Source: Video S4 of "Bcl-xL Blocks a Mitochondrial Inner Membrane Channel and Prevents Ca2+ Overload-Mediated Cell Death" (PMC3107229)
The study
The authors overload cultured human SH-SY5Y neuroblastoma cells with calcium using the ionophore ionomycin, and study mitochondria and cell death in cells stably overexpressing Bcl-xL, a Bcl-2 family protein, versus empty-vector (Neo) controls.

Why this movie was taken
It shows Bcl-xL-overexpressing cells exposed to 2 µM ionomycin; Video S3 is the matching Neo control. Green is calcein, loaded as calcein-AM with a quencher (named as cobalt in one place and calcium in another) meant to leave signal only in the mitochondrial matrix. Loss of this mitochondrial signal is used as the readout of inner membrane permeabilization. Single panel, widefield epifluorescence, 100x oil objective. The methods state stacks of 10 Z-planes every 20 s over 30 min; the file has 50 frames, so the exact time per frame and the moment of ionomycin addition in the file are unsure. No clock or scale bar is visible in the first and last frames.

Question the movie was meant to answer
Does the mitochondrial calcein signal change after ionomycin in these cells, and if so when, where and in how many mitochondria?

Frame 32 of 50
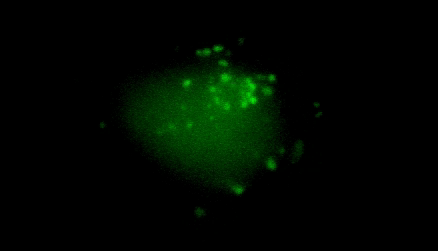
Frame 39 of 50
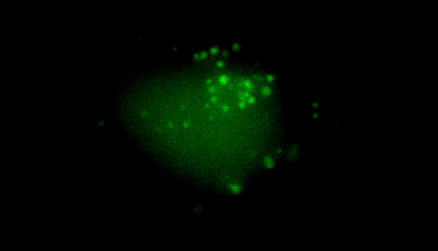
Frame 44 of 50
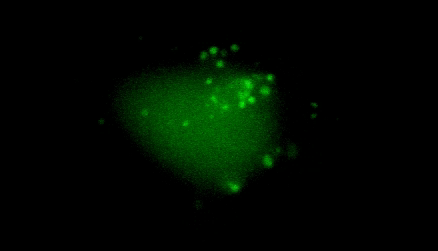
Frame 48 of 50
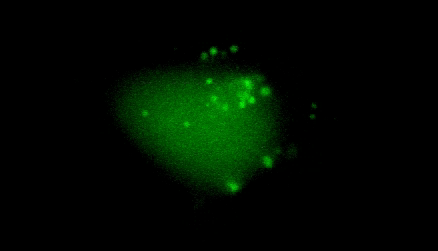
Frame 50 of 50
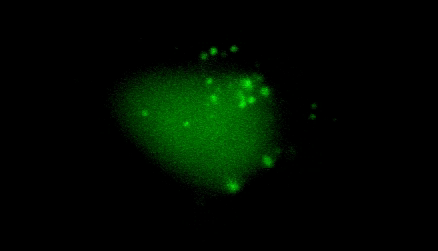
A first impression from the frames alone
A broad faint patch remains for one frame where a mitochondrion has just vanished. Seen: a compact round mitochondrion in frame 44 is replaced in frame 45 by a wider, much fainter patch, which then fades. Established: a small free dye should leave a micron-sized space in far less than a frame interval. A patch therefore means that acquisition caught the release, that the dye was held in a confined space such as a narrow process or bleb, or that the mitochondrion swelled greatly and emptied slowly. The other losses show no equally clear patch, perhaps because they lie against the haze. This may be the only view of the opening itself.

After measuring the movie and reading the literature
A vanishing mitochondrion leaves a one-frame blur
One mitochondrion that suddenly lost its green dye left a broader, dimmer smudge for a single frame; the smudge is real, but it is the only clear case among 31 losses measured in two cells, and the movie cannot show whether it is escaping dye, swelling, or an out-of-focus view caught midway through a stack.

The test that would settle this, looking at the separate focal planes of frame 45, cannot be run: the planes are not deposited, and the stack duration and projection method are not stated. What follows rests on one clear event out of 31 measured losses (1 of 8 in this Bcl-xL cell, 0 of 23 in the Neo cell).

After ionomycin, mitochondria lose trapped calcein one by one, usually from bright to nothing between two frames. The smudge noticed by the first reader is real. The spot keeps a sigma of about 2.5 px until frame 44. In frame 45 it is replaced by a feature of about one fifth the amplitude and sigma 3.6-4.5 px, and by frame 46 nothing remains. Its summed signal is 3382, against a null SD of 278 and maximum of 2012. Neighbours stay sharp. A weaker, flatter residue follows the loss of another mitochondrion at frame 43; it holds 15% of that mitochondrion's signal and exceeds its own null.

The cause is untested. The reader listed caught release, confinement or swelling, but not the way a frame is made. Each time point is ten Z-planes. If a mitochondrion empties partway through a stack, early planes record it intact but defocused and later planes record nothing. A simulation of this gives a broad dim disc; averaging the planes reproduces the observed width and signal reasonably, while a maximum projection keeps too much signal (0.66 against 0.41). The reader's refuting result, unchanged integrated signal, is not met, since 41-66% remains; interrupted stacks can lose signal too, so this does not decide it.

Several results go against my preferred account. Two residues in eight losses would be too many for a one-second stack, though not for one of several seconds. One dim Neo object had a faint broad residue lasting two frames, within the null range. Equally, release or swelling predicts that Neo should show clean cases, and it does not, although injected patches were recovered there in bright, isolated losses. The difference between the cells is post hoc and weak.

The paper plots abrupt loss in numbered mitochondria, not this one, and mentions no patch in the passages read. The nearest opened study, PMC4879635, already describes rounding followed at once by calcein loss, so even the biological reading would be a detail of a known event. I put stack timing at about 45% and a true swelling or emptying stage at about 33%. This is a real but ambiguous frame of low interest.

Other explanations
(1) Genuine intermediate, about 33%: a mitochondrion swollen and partly emptied when imaged. For: greater width with about half the signal, and a second weaker residue in the same cell; ionophore-driven thread-to-ball change followed by immediate calcein loss is known (PMC4879635). The 2 of 8 versus 0 of 23 contrast between cells (Fisher about 0.06, chosen after looking, one cell each) is too weak to tie to Bcl-xL. Against: no gradual swelling before frame 44 and no clean Neo case. (2) Dye briefly held in a narrow process or bleb, or unquenched near the site, about 9%. For: position outside the visible haze, slight lean toward the cell. Against: no structure outlines a compartment; gone next frame. (3) An intact mitochondrion moved in depth for one frame, then lost dye or left, about 9%. Against: neighbours unaffected, position steady to about 1 px, no new spot at frame 46. (4) Codec ghost or frame blending, about 4%. Against: blending leaves a sharp dimmed spot, and most losses leave nothing.

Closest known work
Nearest opened: PMC4879635 (passages): wide-field cobalt-calcein with calcimycin in fibroblasts; mitochondria go from thread to ball, then lose calcein immediately. Same kind of event; different cells and ionophore; no one-frame broadened residue in the passages read. What is left as new is only the residue itself, 1 clear case of 31. PMC3107229 (opened): same movie; reports and plots abrupt single-mitochondrion calcein loss, not the patch. PMC13192729 (opened, passages): dark-field imaging of high-amplitude swelling within seconds of ferutinin in living cells; different readout, ROIs contain several organelles. PMC5499208 (abstract opening in search only): maximum projection of confocal and wide-field stacks creates artefacts; not about stack timing. PMC5487341 (abstract opening only): calcein/cobalt and ionophores in cardiomyocytes.

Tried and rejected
Whole-frame defocus (neighbour widths unchanged). Display gain change (corrected). Noise (null patches). Frame blending (would leave a sharp dimmed spot). Insensitivity in Neo: a synthetic patch of 41% volume injected into the Neo loss frames was recovered at 0.30-0.53 in bright, isolated losses. My earlier dismissal of the frame-43 residue as haze contamination was tested and withdrawn: it exceeds its brightness-matched null. The apparent 25% residue at frame 42 is unsafe because its neighbour (222,79) vanishes at frame 43. The 31 losses were hand-picked from automatic detections, dropping frames 2-8 (moving mitochondria) and duplicates; the 40 late Neo detections were also measured unselected. Five literature searches found no described equivalent.

